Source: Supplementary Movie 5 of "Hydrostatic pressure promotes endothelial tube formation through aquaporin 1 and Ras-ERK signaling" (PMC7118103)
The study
The authors expose cultured human umbilical vein endothelial cells (HUVECs) to 0 (control) or +50 mmHg added hydrostatic pressure, and test how the cells sense and respond to it.

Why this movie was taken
It belongs to a set of live recordings of cell shape with and without pressure, in untreated, solvent-treated (ethanol) and mercuric chloride-treated cells. Here HUVECs were treated with HgCl2, used to block water flux through the water channel aquaporin 1, and kept in the control condition without added pressure. Single phase-contrast view, no fluorescent marker; cells were grown to high confluence on gelatin-coated glass and filmed in serum-free medium. One frame every 15 s; the printed clock runs from -60 to 600 s. Scale bar 50 µm. Unsure: the file number and caption point to the control movie, but a clock starting at -60 s is the timing described for the pressure movies (pressure applied after 1 min); the control may simply share this clock.

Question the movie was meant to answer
Does the shape or area of HgCl2-treated cells change over about 10 min without added pressure?

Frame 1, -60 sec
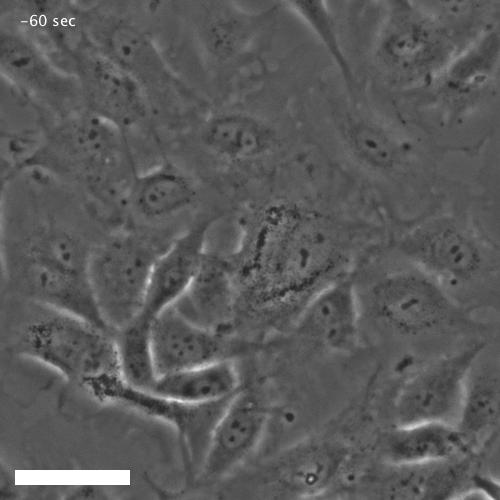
These endothelial cells, taken from umbilical vein, form a thin sheet that in a vessel separates blood from tissue. Each cell holds its shape by balancing actomyosin tension against adhesion to the gelatin, attachment to its neighbours and its own water content. Aquaporin 1 lets water cross the plasma membrane quickly along osmotic or hydrostatic gradients, so water leaving through it could in principle change cell volume and shape under pressure. Mercury blocks the channel by binding a cysteine near its pore, but it also reacts with many other protein thiols. This control therefore asks whether the drug alone alters the cells over ten minutes without added pressure.

At the start the cells are still attached and mostly well spread, with flat oval nuclei and dark, dense nucleoli. Many margins are so thin that they barely show. The lower-left group is more compact: narrow, overlapping or tightly packed cells have darker bodies and bright phase halos, which suggests greater thickness and steeper edges. A few cells carry dense granules, including a large central cell with granules ringing its nuclear region, probably vesicles or other organelles. I see no widespread rounding or blebbing, so there is no sign of gross mercury toxicity yet, though one frame cannot show whether shapes are stable.

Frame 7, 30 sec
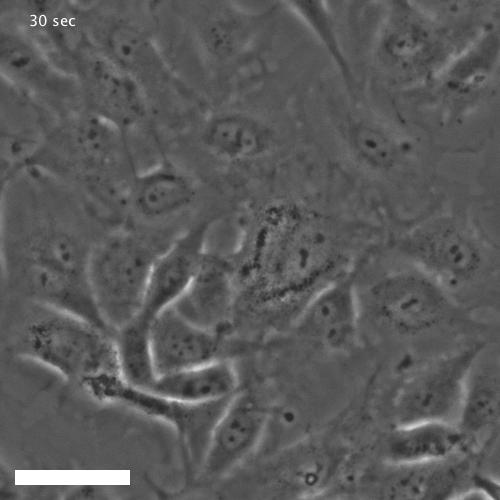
The cells hold their shape over these 90 seconds, including across clock zero, and they are unusually quiet while doing so. The compact group keeps its outlines and contacts, nucleoli stay in place, and the granules of the large central cell hardly jostle. In the paper's untreated and ethanol controls, ordinary HUVECs change about three to five times more over a similar time, as their margins ruffle and their granules wander. Mercury has therefore probably already slowed protrusion and organelle transport, although each condition is a single field.

Only small spots move. A phase-dark body where the compact group meets the granular cell, perhaps packed organelles or a cell fragment, puts out a thin dark tail by 30 seconds. A dark peg beside an arched margin at the far left of the field shifts toward that margin, which straightens. Halos soften together at 30 seconds without moving, so that is a focus change rather than cell flattening.

Blocking aquaporin 1 should not by itself change volume, because the channel sets how fast water crosses the membrane, while osmotic and hydrostatic gradients set the direction. Mercury can also poison ion pumps and cytoskeletal proteins, and resulting swelling or retraction could take minutes to appear.

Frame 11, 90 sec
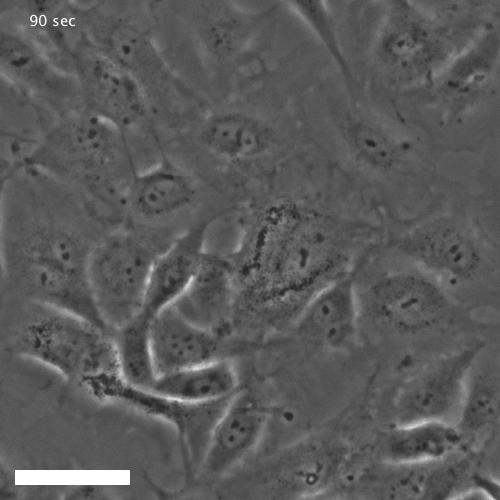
The cells still hold their shape 90 seconds past clock zero, with no visible swelling, shrinkage or retraction. In the compact group, the steep margins enclose the same narrow bodies. The rounded clear area beside the large granular cell also keeps its outline, although a contracting neighbour would be expected to pull it wider. Granules and nucleoli look crisper across the whole field, which fits a return of focus rather than organelles condensing or clustering.

The small pale openings among the very thin margins of the spread cells, one pair with a neighbour near the top centre and one at the far right, have been there since the first frame with the same outline and contrast. Whether they are true gaps or very thin cytoplasm, no lamella is advancing over them and none is pulling back from them.

Movement is confined to small sites. The dark body beside the compact group has lost its tail and become two-lobed, and a short dark rod in a spread cell has shrunk by about a sixth since clock zero. Steady outlines fit balanced tension and adhesion, but they fit equally well a cytoskeleton that mercury has slowed, and they cannot show whether aquaporin 1 is blocked.

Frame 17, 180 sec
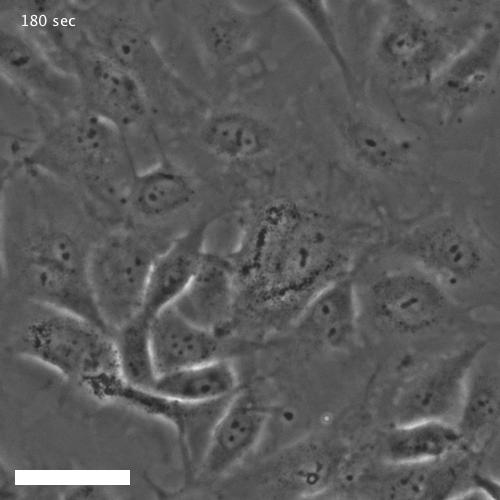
The cells keep their shape for another 90 seconds, so three minutes past clock zero mercury still causes no visible loss of spread area. The narrow cells of the compact group hold their outlines and contacts, nucleoli stay in place, and the clear space beside the granular cell has not widened. The granules of that cell are almost frozen: their pattern changes little more over a minute than between consecutive frames, whereas granules in the untreated and ethanol controls rearrange clearly in the same time. Mercury has probably slowed organelle transport, either directly through motor and cytoskeletal thiols or by running down ATP.

The pale openings at the far right and near the top centre neither grow nor fade, so the thin lamellae show neither retraction nor spreading.

The exceptions are small. The dark body beside the compact group gathers into one rounded mass, and a dark lump at the end of an isolated narrow cell, near the lower right, merges with the cell's tip. If mercury were seriously disabling the sodium pump, cells should eventually gain salt and water and swell or bleb, and none blebs. The bright ringed spot that appears abruptly at 165 seconds, with no cell edge changing, is probably a particle that has settled onto a cell rather than a bleb.

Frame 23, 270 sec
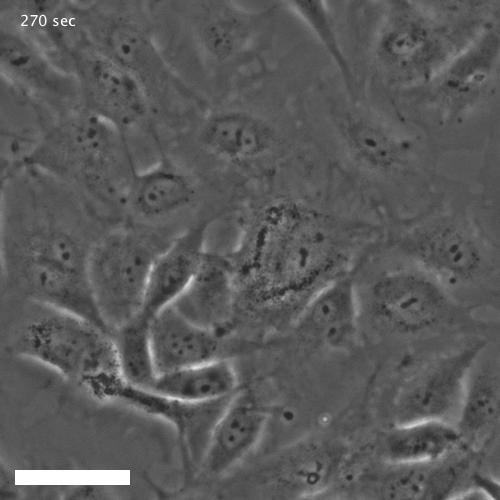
The cells still hold their contacts and spread area four and a half minutes past clock zero. The narrow cells of the compact group keep the same contacts and steep margins, nucleoli stay in place, and the clear space beside the granular cell has not opened. Mercury has caused no blebbing or contraction, although small thickness changes would escape a phase-contrast outline.

The thinnest lamellae are as still as the cell bodies. The pale openings near the top centre and at the far right keep their outline and contrast throughout the interval. Actin-driven lamellipodia normally close such spaces in endothelial sheets: junction-associated intermittent lamellipodia of 1 to 5 µm come and go along HUVEC junctions (PMC7815704). None is seen crossing these openings, which fits protrusion being suppressed by mercury, though a quiet patch of a confluent sheet could look similar.

The dark body beside the compact group stays a single rounded mass and begins to pinch off a small lobe toward the granular cell. The bright ringed spot stays in place, as expected of a settled particle.

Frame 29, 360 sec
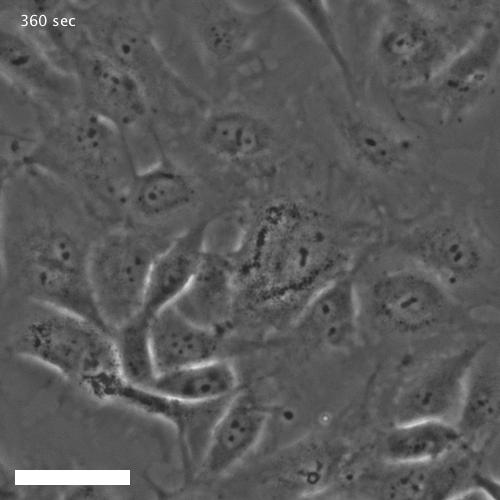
The cells keep their contacts and general outline six minutes past clock zero, so mercury still causes no visible contraction without added pressure. Nucleoli stay in place and adhesions are evidently still holding.

A very slow change is now just measurable in the thickest cells. The bright margins of the most compact narrow cell stand about half a micrometre farther apart than at the start, and the clear space beside the granular cell is narrower by a third to two thirds of a micrometre. That is broadening, the opposite of retraction. Slight swelling as mercury weakens ion pumping would do this, and so would slow relaxation and flattening, and phase contrast cannot tell them apart. A slow focus change could add to it, although abrupt focus changes earlier in the recording moved these margins by much less.

The thin lamellae remain still, since the pale openings near the top centre and at the far right keep the same size and contrast. The dark body beside the compact group has now released a small satellite a few micrometres away, one of the few local rearrangements still under way.

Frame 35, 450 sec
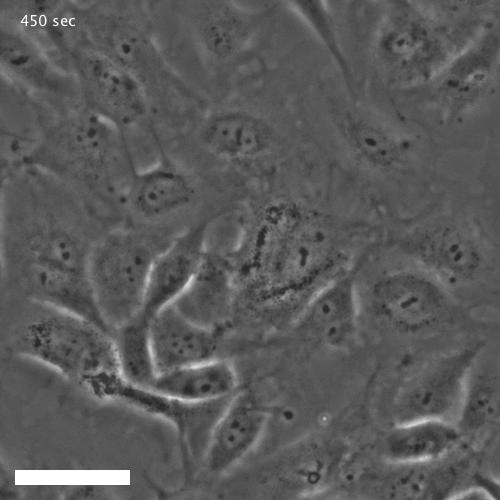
The cells again keep their outlines and contacts, and their residual activity is still low. Over about a minute the field changes roughly four to five times less than in the untreated and ethanol controls at the same stage. The granules around the granular cell's nucleus keep their ring almost grain for grain, which suggests that the cytoskeleton holding them has not collapsed, but also that little is being transported along it.

The narrow compact cell continues to broaden, by a fraction of a micrometre per few minutes, and the clear space beside the granular cell does not widen. Slow swelling or flattening of the thick cells would explain this better than contraction. No bleb accompanies it, so any failure of ion pumping is mild so far.

The pale openings near the top centre and at the far right are unchanged, so no lamella is visibly advancing or withdrawing there. The dark body beside the compact group becomes narrower and more irregular, while its satellite stays put.

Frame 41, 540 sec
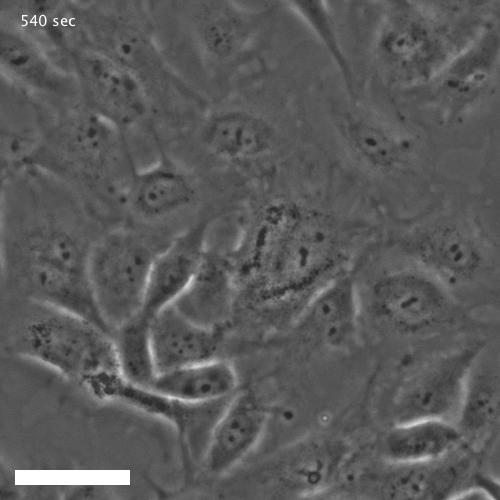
The cells still keep their contacts and adhesion nine minutes past clock zero, with no contraction under mercury without added pressure. In the compact group the thick narrow cell is now about 0.8 µm, or 6%, wider between its bright margins than at the start, and an isolated narrow cell elsewhere has broadened by a similar few per cent. This is still a slow, slight broadening with no blebs, and swelling or flattening could produce it. All halos soften together at 495 seconds, which is a focus change, but it moves the margins too little to account for the trend.

The thinnest edges are unchanged. The openings near the top centre and at the far right keep their size, shape and contrast, so no lamella is folding or advancing there. The dark body beside the compact group turns paler and more ragged, partly because of the focus change.

This baseline matters for the pressure experiment: a contraction of treated cells could not readily be blamed on mercury alone. The reverse does not follow, because cells already slowed by mercury might fail to contract under pressure for reasons unrelated to aquaporin 1. Without a driving gradient, blocked and open channels would also look the same.

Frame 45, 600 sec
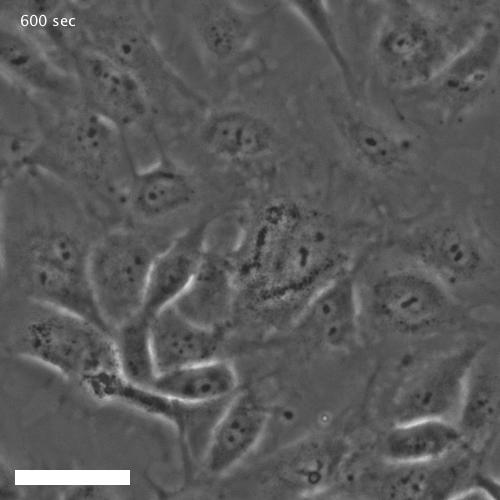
The cells end the recording attached, spread and in contact much as they began, so about ten minutes in HgCl2 without added pressure produces no contraction, rounding or blebbing. The granular cell keeps its ring of organelles, and the pale openings near the top centre and at the far right are the same size as at the start.

The cells are not completely unchanged. The thick narrow cell of the compact group ends nearly 1 µm, about 7%, wider between its bright margins, and the clear space beside the granular cell ends about 1 µm narrower. Slight swelling from weakened ion pumping, or slow flattening, could explain both, and height changes cannot be seen here.

The stillness is probably partly a drug effect. In this last minute the field still changes several times less than in the untreated and ethanol controls. Actin protrusion and organelle movement seem suppressed, so shape may be held by a slowed cytoskeleton as much as by an active balance of tension and adhesion. If so, a missing pressure response in mercury-treated cells would not by itself prove that aquaporin 1 carries it.

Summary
HUVECs form a thin sheet whose shape depends on actomyosin tension, adhesion to gelatin and neighbours, and water content. Aquaporin 1 sets how fast water crosses the membrane, while osmotic and hydrostatic gradients set the direction. Mercury blocks the channel at a cysteine in its pore filter (PMC10340331) but also reacts with other protein thiols, so this movie tests the drug without added pressure.

From -60 to 600 s the cells stayed spread and attached. Nuclei and nucleoli stayed in place, nothing changed across the sheet at clock zero, and there was no rounding, blebbing or retraction. The pale openings among the thin margins kept the same size and contrast throughout. Local movement was limited to small phase-dark bodies, mostly in the first few minutes. The thick narrow cells broadened slowly by about 4 to 7%.

The cells were much stiller than ordinary HUVECs. Over 75 s the field changed about three to five times less than in the paper's untreated and ethanol controls, where margins ruffled and granules wandered. Mercury has probably slowed the cytoskeleton, not just the water channel.

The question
HgCl2-treated cells showed no sheet-wide change in outline and no contraction over about ten minutes without added pressure. The answer is clear for gross shape and partial for area. The bright margins of the narrow compact cell moved apart by nearly 1 µm and the clear space beside the granular cell narrowed by about 1 µm, which is slight broadening. Abrupt focus changes near 30, 90 and 495 s moved these margins far less than that. Whole cells were not traced, because many thin margins are invisible, and this is one field. The untreated and ethanol control movies carry the same clock starting at -60 s, so that clock does not cast doubt on this being the control. The movie cannot show whether aquaporin 1 was blocked.

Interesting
The stillness may be a drug effect. The second mercury movie, with pressure, is also quieter than its untreated and ethanol counterparts. A lost pressure response could then reflect general slowing of actin and motors, although aquaporin 1 itself has been linked to F-actin organisation and migration in human endothelial cells (PMC2701997). Confidence is moderate, since each condition is one field. Aquaporin 1 knockdown without mercury, with an actin reporter and an ATP measurement, would separate the two.

The thick cells broadened slowly. Swelling from weakened ion pumping and simple flattening both fit. Confidence is moderate that the margins moved and low for the cause. Volume imaging with a cytosolic dye or quantitative phase, with and without ouabain, would tell.

The dark body between the compact group and the granular cell put out a tail, rounded up by 180 s, shed a small satellite by 360 s and then became ragged. It may be packed organelles or a fragment of a cell process. The tail of the tapered cell just below the compact group darkened by about a third, mostly after 360 s and partly with the focus change at 495 s, while the sides of its body stayed put, which suggests local thickening. Confidence is low for both. A membrane dye with interference reflection imaging would show what they are.

